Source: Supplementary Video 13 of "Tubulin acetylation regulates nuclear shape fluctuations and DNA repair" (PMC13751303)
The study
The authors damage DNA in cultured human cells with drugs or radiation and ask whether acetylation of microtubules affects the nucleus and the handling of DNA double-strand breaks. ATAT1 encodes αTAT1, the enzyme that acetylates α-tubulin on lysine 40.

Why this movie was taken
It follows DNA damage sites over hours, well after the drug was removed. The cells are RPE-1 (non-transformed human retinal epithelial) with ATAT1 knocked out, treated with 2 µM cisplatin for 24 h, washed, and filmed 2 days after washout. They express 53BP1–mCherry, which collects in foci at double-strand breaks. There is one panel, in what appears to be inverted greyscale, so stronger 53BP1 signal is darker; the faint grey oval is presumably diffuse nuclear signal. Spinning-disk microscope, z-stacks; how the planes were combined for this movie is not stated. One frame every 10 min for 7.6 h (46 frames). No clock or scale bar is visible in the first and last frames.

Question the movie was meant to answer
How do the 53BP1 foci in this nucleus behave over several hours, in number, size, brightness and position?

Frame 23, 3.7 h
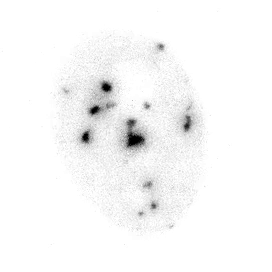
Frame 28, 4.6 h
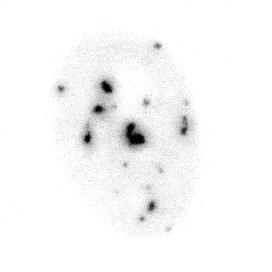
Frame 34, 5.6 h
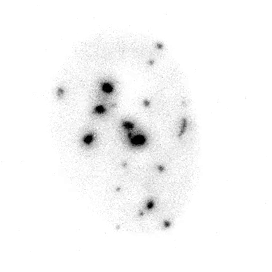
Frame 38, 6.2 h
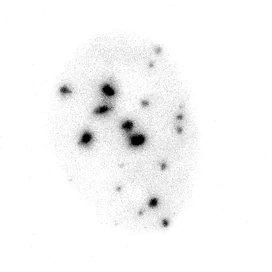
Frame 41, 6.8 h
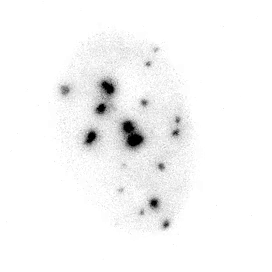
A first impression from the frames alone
One damage domain joins, parts and rejoins a larger one, with a transient bead on the connecting neck. Frames show: a bridge at 3.7 h, a hooked joint body at 4.6 h, a thin neck carrying a bead at 5.6-5.7 h, two separate bodies at 6.1-6.4 h, contact at 6.8 h and one body by 7.6 h. Lobe spacing hardly changes as the bead is taken into the lower lobe. Inference: a simple fused droplet should not part again without a force or a loss of cohesion, so the domains may stay separately anchored while a shared 53BP1-rich layer condenses and withdraws. The bead could be a third small lesion or a thinning bridge. The three earlier partners do not visibly separate, so different partners seem to have different bond stability.

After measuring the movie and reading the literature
Two damage clusters touch, ease apart, then merge
In one nucleus, one pair of neighbouring DNA-damage clusters came together, drew about 40% further apart while the link between them faded, and came together again over four hours; whether they were ever physically joined is not settled.

What could not be tested comes first: without unclipped z-stacks, a chromatin label or a perturbation, this movie cannot show whether the two clusters physically fused, what holds them or what moved them. The paper's stills of this experiment, Fig. 6d, were not available.

Two days after cisplatin, one ATAT1-knockout nucleus carries a growing central 53BP1 cluster. One pair in it does what the first reader saw. The level connecting the upper lobe to the body rises from 71-82 in frames 21-22 to 248 in frame 28, falls to 146 in frame 38 and is back at 247-254 in frames 42-46. A bead is visible by eye in frames 34-36.

Two details fail. The spacing changes, from 12.0 to 16.8 and back to 12.7 px, and the link weakens as spacing grows (Spearman -0.87). And separation is never complete at a lower threshold, although two lobes without a bridge reproduce the contact left in frames 37-39.

Much of the joined appearance is overlap. At matched spacing the frame-38 lobes predict 234 against 248 seen at 12.0 px, and 198-202 against 234-236 at about 13 px. The excess is modest, and the neck itself may bias the measured spacing. The first neck is off the lobe axis, which favours some real material there. Other results count against a firm claim: the extra-component fit is also favoured where no bead is seen, and body signal and a small neighbour dip at frames 37-38, so focus may deepen the minimum. I put a real first bridge at 0.6.

A second, unclipped pair at the right edge also merges and parts; it was not tested for overlap. So two of four groups inspected show measured joining and parting; a third does so by eye, and the first three foci cannot be judged because their body is clipped. Different bond stability is therefore unsupported. No other movie opened can test an event of hours.

The paper says that persistent breaks 'cluster and coalesce' here; I found no mention of parting. The nearest paper opened, PMC5290537, reports pairing by movement and fission of 53BP1 foci; PMC10620078 reports slow, non-round fusion; a review reports frequent fusion and fission and warns that ordinary microscopy cannot separate clustering from fusion. What remains new is a single slow join-part-rejoin cycle in long-lived cisplatin damage. Scoring many pairs in the unclipped 24 h stacks would decide whether it is common.

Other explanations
1. Optical overlap only, foci never connected and possibly at different depths: about 0.3. For: saddle tracks spacing; parted frames fit without a bridge; at 12.0 px overlap gives 234 of 248; the projection is not stated. Against: a deficit of 34-36 levels at 12.9-13.3 px and an off-axis neck; an unseen third focus or body asymmetry could explain both.

2. The bead is a third small focus, or the left shoulder of the body re-emerging: about 0.5, compatible with the best explanation or with rival 1. For: fitted components lie at x 128-131 in most fitted frames from 23 to 36 and the shoulder is visible in frames 23-25. Against: frame 29 fits elsewhere (y 138.6) and no unbroken track exists because of clipping.

3. A thinning liquid neck: about 0.15. For: the bead appears as the neck weakens. Against: no round relaxation; half-FRAP of other late foci argues against an interface. Untested here.

4. Active pulling by actin or microtubules: about 0.1. The paper assigns transport of large foci to actin. Untested for this event.

5. Focus change as the main cause of the parting: about 0.1. For: body signal and a small focus dip at frames 37-38. Against: the parting spans frames 33-40 and upper-lobe signal stays steady. Splicing or bleaching: under 0.02.

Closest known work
NEAREST, opened: PMC5290537 (Sci Rep 2017). Live mCherry-BP1-2 foci pair by movement (>93% of pairing events), stay paired, or arise by fission; >85% of dynamic pairs began within 2 µm. Same: neighbouring foci join by movement, and a focus can divide. Differs: radiation, other cells; no join-part-rejoin cycle of one pair in the passages read.

PMC10620078 (opened; Nature 2023): 53BP1-GFP foci fuse slowly, mostly without a spherical product; no interfacial barrier at 4 h; polymer-polymer phase separation proposed. Same: slow, non-round joining. Differs: induced breaks, about 1 h of imaging.

PMC9602295 (opened; review): reports that Kilic et al. saw frequent fusion and fission of 53BP1 foci; warns that conventional microscopy often cannot tell clustering from real fusion.

PMC12461648 (opened): amorphous 53BP1 foci in RPE1 stretch and collapse and have subcompartments; cites 'frequent fusion and rare fission'.

Kilic et al. 2019 could not be opened; known here only through these papers.

LEFT AS NEW: one slow cycle of one pair in persistent cisplatin damage in one ATAT1-knockout nucleus.

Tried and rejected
Constant spacing: rejected (12.0-16.8 px). Complete separation at 6.1-6.4 h: not shown (saddle at least 146), though a bridge-free fit reproduces it. Extra-component fit as proof of a bead: rejected as not specific, since it is also favoured in frames without a visible bead. Raw rigid-lobe comparison: replaced by matched spacing, which shrinks the excess. Later joining (frames 42-46) as evidence of a bridge: dropped, lobe growth and clipping not modelled. Overlap model for the right-edge pair: not run. Volume conservation: not attempted because of clipping and rising signal. Ten-minute movies: too short. Video 16: no time course.

